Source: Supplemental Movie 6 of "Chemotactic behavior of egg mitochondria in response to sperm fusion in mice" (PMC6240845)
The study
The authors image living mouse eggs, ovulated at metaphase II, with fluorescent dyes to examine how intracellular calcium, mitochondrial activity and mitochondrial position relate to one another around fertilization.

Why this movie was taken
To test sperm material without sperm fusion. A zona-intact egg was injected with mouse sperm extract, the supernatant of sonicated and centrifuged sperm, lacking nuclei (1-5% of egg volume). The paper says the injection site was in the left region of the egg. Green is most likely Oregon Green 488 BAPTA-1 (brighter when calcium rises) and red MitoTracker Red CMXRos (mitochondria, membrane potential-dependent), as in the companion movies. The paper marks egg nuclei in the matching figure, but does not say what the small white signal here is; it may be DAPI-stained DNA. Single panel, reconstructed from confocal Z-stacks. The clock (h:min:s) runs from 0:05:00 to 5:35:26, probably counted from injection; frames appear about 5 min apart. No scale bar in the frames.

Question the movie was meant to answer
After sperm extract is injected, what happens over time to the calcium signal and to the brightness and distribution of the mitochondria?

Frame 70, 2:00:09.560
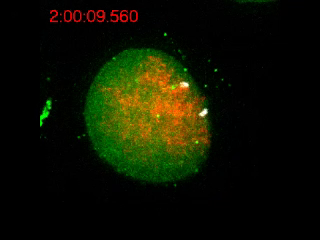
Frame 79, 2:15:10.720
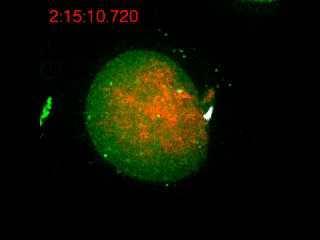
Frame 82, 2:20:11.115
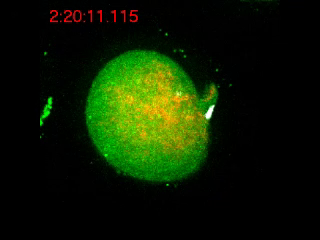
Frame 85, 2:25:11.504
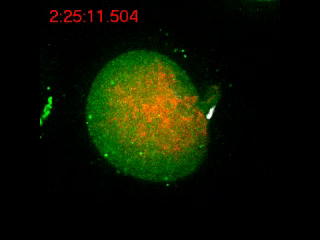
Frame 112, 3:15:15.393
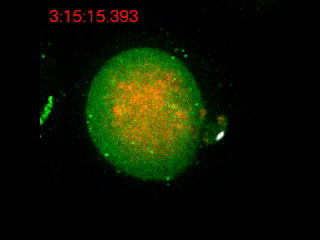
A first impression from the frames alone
Mitochondria line up in converging tracts that reach the polar body neck, then break into clumps. At 2:25-2:30 MitoTracker forms two narrow, pointed tracts. One runs from the faint inner chromosome set to the cortical notch, and the other ends at the outer set. By 2:40 a tapering strand still touches the polar body chromosomes, and by 2:55 only separate clumps remain. The notes describe dispersal from the spindle but not this linear order. It probably marks mitochondria held on late central-spindle or midbody-bound microtubules while the rest of the pool moves to the centre. If so, the egg would be actively keeping or pulling mitochondria back at the neck, which may explain why so few enter the polar body.

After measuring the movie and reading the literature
Brief mitochondrial strands near one forming polar body
In one egg injected with sperm extract, two short strands of mitochondria point towards the neck of the forming polar body for about half an hour and then give way to clumps, but neither other egg filmed dividing shows them, and nothing in the movie tests whether the egg is holding these mitochondria back.

No test of cause was possible: the movie has no label for microtubules, actin or membrane, one image per 5 min, and no second extract-injected egg. The strands themselves appear in 1 of 3 eggs seen forming a polar body.

When a mouse egg completes meiosis it pinches off a tiny polar body holding half the chromosomes. The first reader saw mitochondria form two pointed strands at the pinch site and suggested that the egg was holding mitochondria back.

The strands are visible image features. An upper one, about 20 pixels long, runs from the chromosome set kept in the egg to the notch. A shorter lower one touches the departing set. From 2:15 to 2:40 the upper strand is 1.29-1.52 times brighter than its brighter flank, above the 99th percentile of the mitochondrial area in all six images, though narrowly in three. Few random sites match it, in a coarser search. Against this, the ridge filter does not list it at 2:20 or 2:25, the bar fit at 2:25-2:30 sits on the edge of the mass, and equally strong bars occur elsewhere earlier.

The description needs correcting. The strands may start at 2:05. Their tips stay about 14 pixels apart at 2:30, and the upper one lies 25-55 degrees off the line between the chromosome sets until 2:45. Clumps remain near the neck, but none can be traced to a strand.

Holding back is not shown. A mitochondrial patch is already in the bulge at 2:05, and red at the base of the polar body later suggests some neck mitochondria may have entered it. This polar body is poor in red signal, but that of the sperm-fused egg in movie 1 is rich, fed by a broad stream through the neck. Movie 4 shows no strands. Those two eggs lack the zona, so handling as well as treatment differs.

The likeliest account, at about even odds, is that mitochondria lining the late spindle are reshaped as the furrow narrows. Microtubule or actin attachment, or a side-on view of the edge of the mass, remain open.

The paper does not mention the strands; its figure stops at 140 min, just before they are clearest. Its drugs blocked polar body formation, so they do not address the neck. The nearest other paper I opened describes a second polar body with a spindle protrusion and carried-over mitochondria. Search openings report mitochondria at the HeLa furrow and around the mouse oocyte spindle. What is left as new is a brief pattern in one egg.

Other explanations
1. Active hold or pull on midzone microtubules (first reader), about 20%. For: place and timing; openings of two HeLa papers report mitochondria recruited or transported to the furrow, microtubule-dependent in one. Against: the strand is 25-55 degrees off the DNA-DNA line at 79-94; no backward movement can be followed; no perturbation. Against retention in particular: a mitochondrial patch is already in the bulge from 2:05; red also shows at the polar body base at frames 103-118, so some neck mitochondria may have entered it; and the movie 1 polar body is not poor in mitochondria (red per area 0.79-1.14 of the egg, against 0.12-0.18 here). For retention: this egg's polar body does have low red, lower than its green (0.34-0.45), and a clump stays on the egg side. The polar body's share of red rises from 0.56% (97) to 1.11% (121), then is 0.86% at 139, which is neutral.

2. Edge of the mass seen side-on, folded cortex, or projection, about 20%. For: at 85-88 the strongest fit is the mass edge; the ridge filter misses the strand at 82 and 85; the polar body patch fades at 85-91 and returns at 94, so the view changes. Against: the strand is seen in several independent images and turns with the DNA.

3. Actin-based strands, about 10%. For: the paper finds redistribution blocked by latrunculin A, not nocodazole. Against: that concerns movement towards fused sperm, and both drugs stopped polar body extrusion, so the neck was not tested.

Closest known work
Opened:
- PMC6240845 (source): same movie. Reports egg-wide redistribution, not strands at the neck.
- PMC10167372 (passages on mitochondria and protrusion): nearest other opened paper. A second polar body keeps a spindle protrusion and carries some mitochondria. The passages read do not describe strands in the egg.

Left as new relative to these: only the brief strands on the egg side of the neck, in one egg.

Not opened, opening lines seen in search:
- PMC3749163: mitochondria recruited to the cleavage furrow in HeLa. Same place in division; mitotic and symmetric.
- PMC4812650: microtubule-dependent transport of mitochondria to the HeLa furrow. Same idea as the proposed mechanism, different cell.
- PMC6959240: mitochondria surround a layer outside the mouse meiosis I spindle. Same spindle-lining arrangement, earlier division.

Six searches found no paper on such strands in meiosis II, but they match titles and abstracts of open papers only.

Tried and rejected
- Repeated frames: only independent images counted.
- DNA bleed into red: blue subtracted; strands remain. Next to the DNA at 73-76 some bleed cannot be ruled out.
- Calcium-channel bleed: strands are clearest at 2:25-2:30, after the green peak at 2:20 has fallen.
- Horizontal streak artefact: the horizontal share of strong bars is 7-11% at strand times, within the 2-13% range of the movie.
- Strand along the line between DNA sets: rejected for 79-94 by the angles.
- Polar bodies generally poor in mitochondria: contradicted by movie 1.
- My own earlier wording that strands appear as the DNA separates: dropped, because the separation was steady at about 35 px from frame 52.
- Polar body estimates use hand-drawn boxes and projected area, so they are rough.

